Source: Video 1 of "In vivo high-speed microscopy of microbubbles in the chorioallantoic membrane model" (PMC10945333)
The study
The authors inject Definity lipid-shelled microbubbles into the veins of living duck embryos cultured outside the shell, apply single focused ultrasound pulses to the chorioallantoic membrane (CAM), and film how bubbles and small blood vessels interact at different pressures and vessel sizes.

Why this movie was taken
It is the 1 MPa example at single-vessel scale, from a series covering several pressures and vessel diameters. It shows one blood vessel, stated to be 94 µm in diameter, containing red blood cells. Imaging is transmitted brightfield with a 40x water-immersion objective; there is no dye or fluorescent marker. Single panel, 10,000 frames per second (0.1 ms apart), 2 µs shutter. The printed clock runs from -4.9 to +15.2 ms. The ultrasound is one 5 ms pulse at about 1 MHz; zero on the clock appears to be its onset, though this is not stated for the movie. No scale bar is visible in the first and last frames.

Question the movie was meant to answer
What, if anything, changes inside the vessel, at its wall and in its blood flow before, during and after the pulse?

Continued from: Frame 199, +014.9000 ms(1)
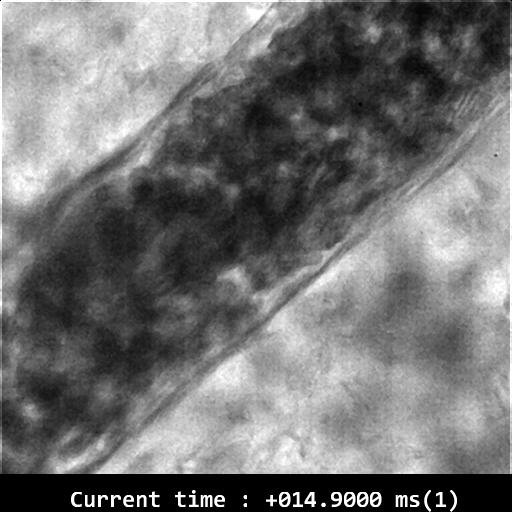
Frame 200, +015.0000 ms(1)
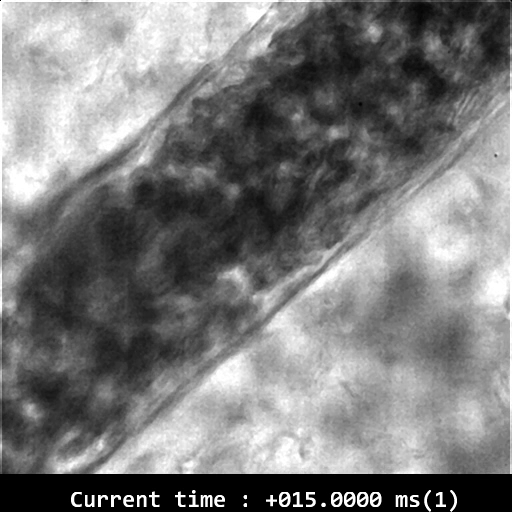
The vessel did not visibly change over this 0.1 ms. At the 2 to 3 mm/s measured just before, red cells should advance only 0.2 to 0.3 µm, and the mid-lumen clusters, the angular plasma gap in the lower half and the streaks along the lower wall sit almost where they were. The blood is therefore probably still flowing as before, with no sudden jump to suggest a surviving bubble or a late force.

A rounded outline about 10 µm across, the size of a red cell, stands out more clearly in the downstream part of the lumen. Cells cannot slide far enough in 0.1 ms to uncover it, and wall strands and outside tissue sharpen too, so this reflects better image detail.

The upper wall, pushed outward at onset, keeps its bend and the paler strip inside it. The membrane brightens on both sides of the vessel, as in the earlier lighting flicker, and no dark patch beside either wall suggests escaped red cells.

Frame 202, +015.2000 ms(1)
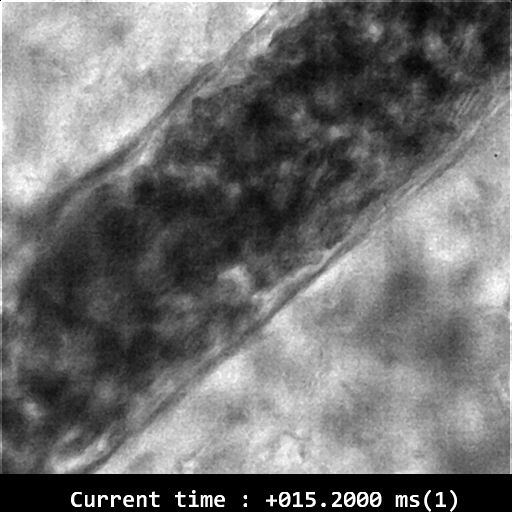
The vessel did not visibly change over these last 0.2 ms. At 2 to 3 mm/s, red cells should advance only 0.4 to 0.6 µm, and the mid-lumen clusters and the angular plasma gap sit almost where they were. The blood is therefore probably still flowing as before. The membrane dims and turns grainy on both sides of the vessel at once, so this is the earlier lighting flicker rather than escaped red cells.

The recording ends about 10 ms after the stated end of the pulse. Its violent event came at onset, when a probable Definity gas body appeared and vanished, both walls were pushed sideways, and red cells were rearranged and briefly driven backward downstream, all within about 0.3 ms. The circulation then ran at little more than half speed and recovered over several milliseconds, to about 95% of its earlier rate. The upper wall beside the site has not fully returned: it still lies about 3 µm outward, with a shallower bend. No rupture or blockage is visible, but plasma leakage, endothelial injury and slower constriction cannot be judged without a dye or longer observation.

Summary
The embryo's heart probably drives the red cell column through this chorioallantoic vessel, while viscous drag at the endothelium slows its outer layers. From -4.9 to -0.1 ms, mid-lumen cells moved at roughly 2.5 to 3 mm/s toward one end and cells beside the lower wall lagged, with both walls steady. At 0.0 ms, a dark body about 14 µm across, probably Definity gas, appeared against the upper wall and red cells were abruptly rearranged. By 0.1 ms it was gone; both walls had moved toward the same side, the upper by about 5 µm beside the body and the lower by about 3 µm. Between 0.1 and 0.2 ms blood converged on the site, so cells downstream briefly ran backward. Flow was forward everywhere by 0.3 ms, but at only 55 to 60% of its earlier speed until about 1.5 ms. It recovered to about 90% by 5 ms and about 95% later. The lower wall returned almost completely by 0.5 ms; the upper wall beside the site stayed 2 to 3 µm outward, with a shallower bend, to the end. No rupture, blockage or cell spill was visible.

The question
The movie answers this partly. Before the pulse, blood flowed steadily inside an intact vessel. During it, one event lasting about 0.3 ms displaced blood and walls and briefly reversed flow downstream; a slowdown of the whole column then faded over several milliseconds. Fine detail was also lost from 0.0 ms and returned abruptly at 5.0 ms, as in other recordings of the series, which supports these as the pulse's start and end. Acoustic radiation force moving the membrane in depth is the likely cause. After the pulse (+5.2 to +15.2 ms), flow stayed near its old speed and neither wall made any abrupt move. The bubble's identity and collapse are inferred, because 0.1 ms spans about 100 acoustic cycles. Plasma leakage, endothelial injury and slow constriction cannot be judged without dye or longer filming, and there is no bubble-free control.

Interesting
The whole vessel moved sideways, but only the upper wall beside the probable gas body kept an offset. It held after the image sharpened at 5.0 ms, so softening alone does not explain it. The wall may have crept, stretched or had cells pressed into its inner layer; I am moderately sure of the offset, not its cause. An endothelial label, a leak tracer and minutes of follow-up could tell these apart.

Flow took milliseconds to recover, although inertia in a vessel this size should fade within a few tenths of a millisecond. Stored pressure in compliant vessels, bubble activity outside the view or continuing ultrasound forces could each slow it. The slowdown is well supported because every layer shows it; the cause is a guess. Comparing short with 5 ms pulses, and pulses without bubbles, would test it.

Cells about 10 µm from the lower wall moved at roughly 1.2 mm/s before the pulse, against 2.5 to 3 mm/s in mid-lumen. This is close to a simple parabolic profile and implies near-wall shear of about 100 per second. I am only moderately sure, because cell depth is unknown. Depth-resolved particle tracking over whole heartbeats would measure it.

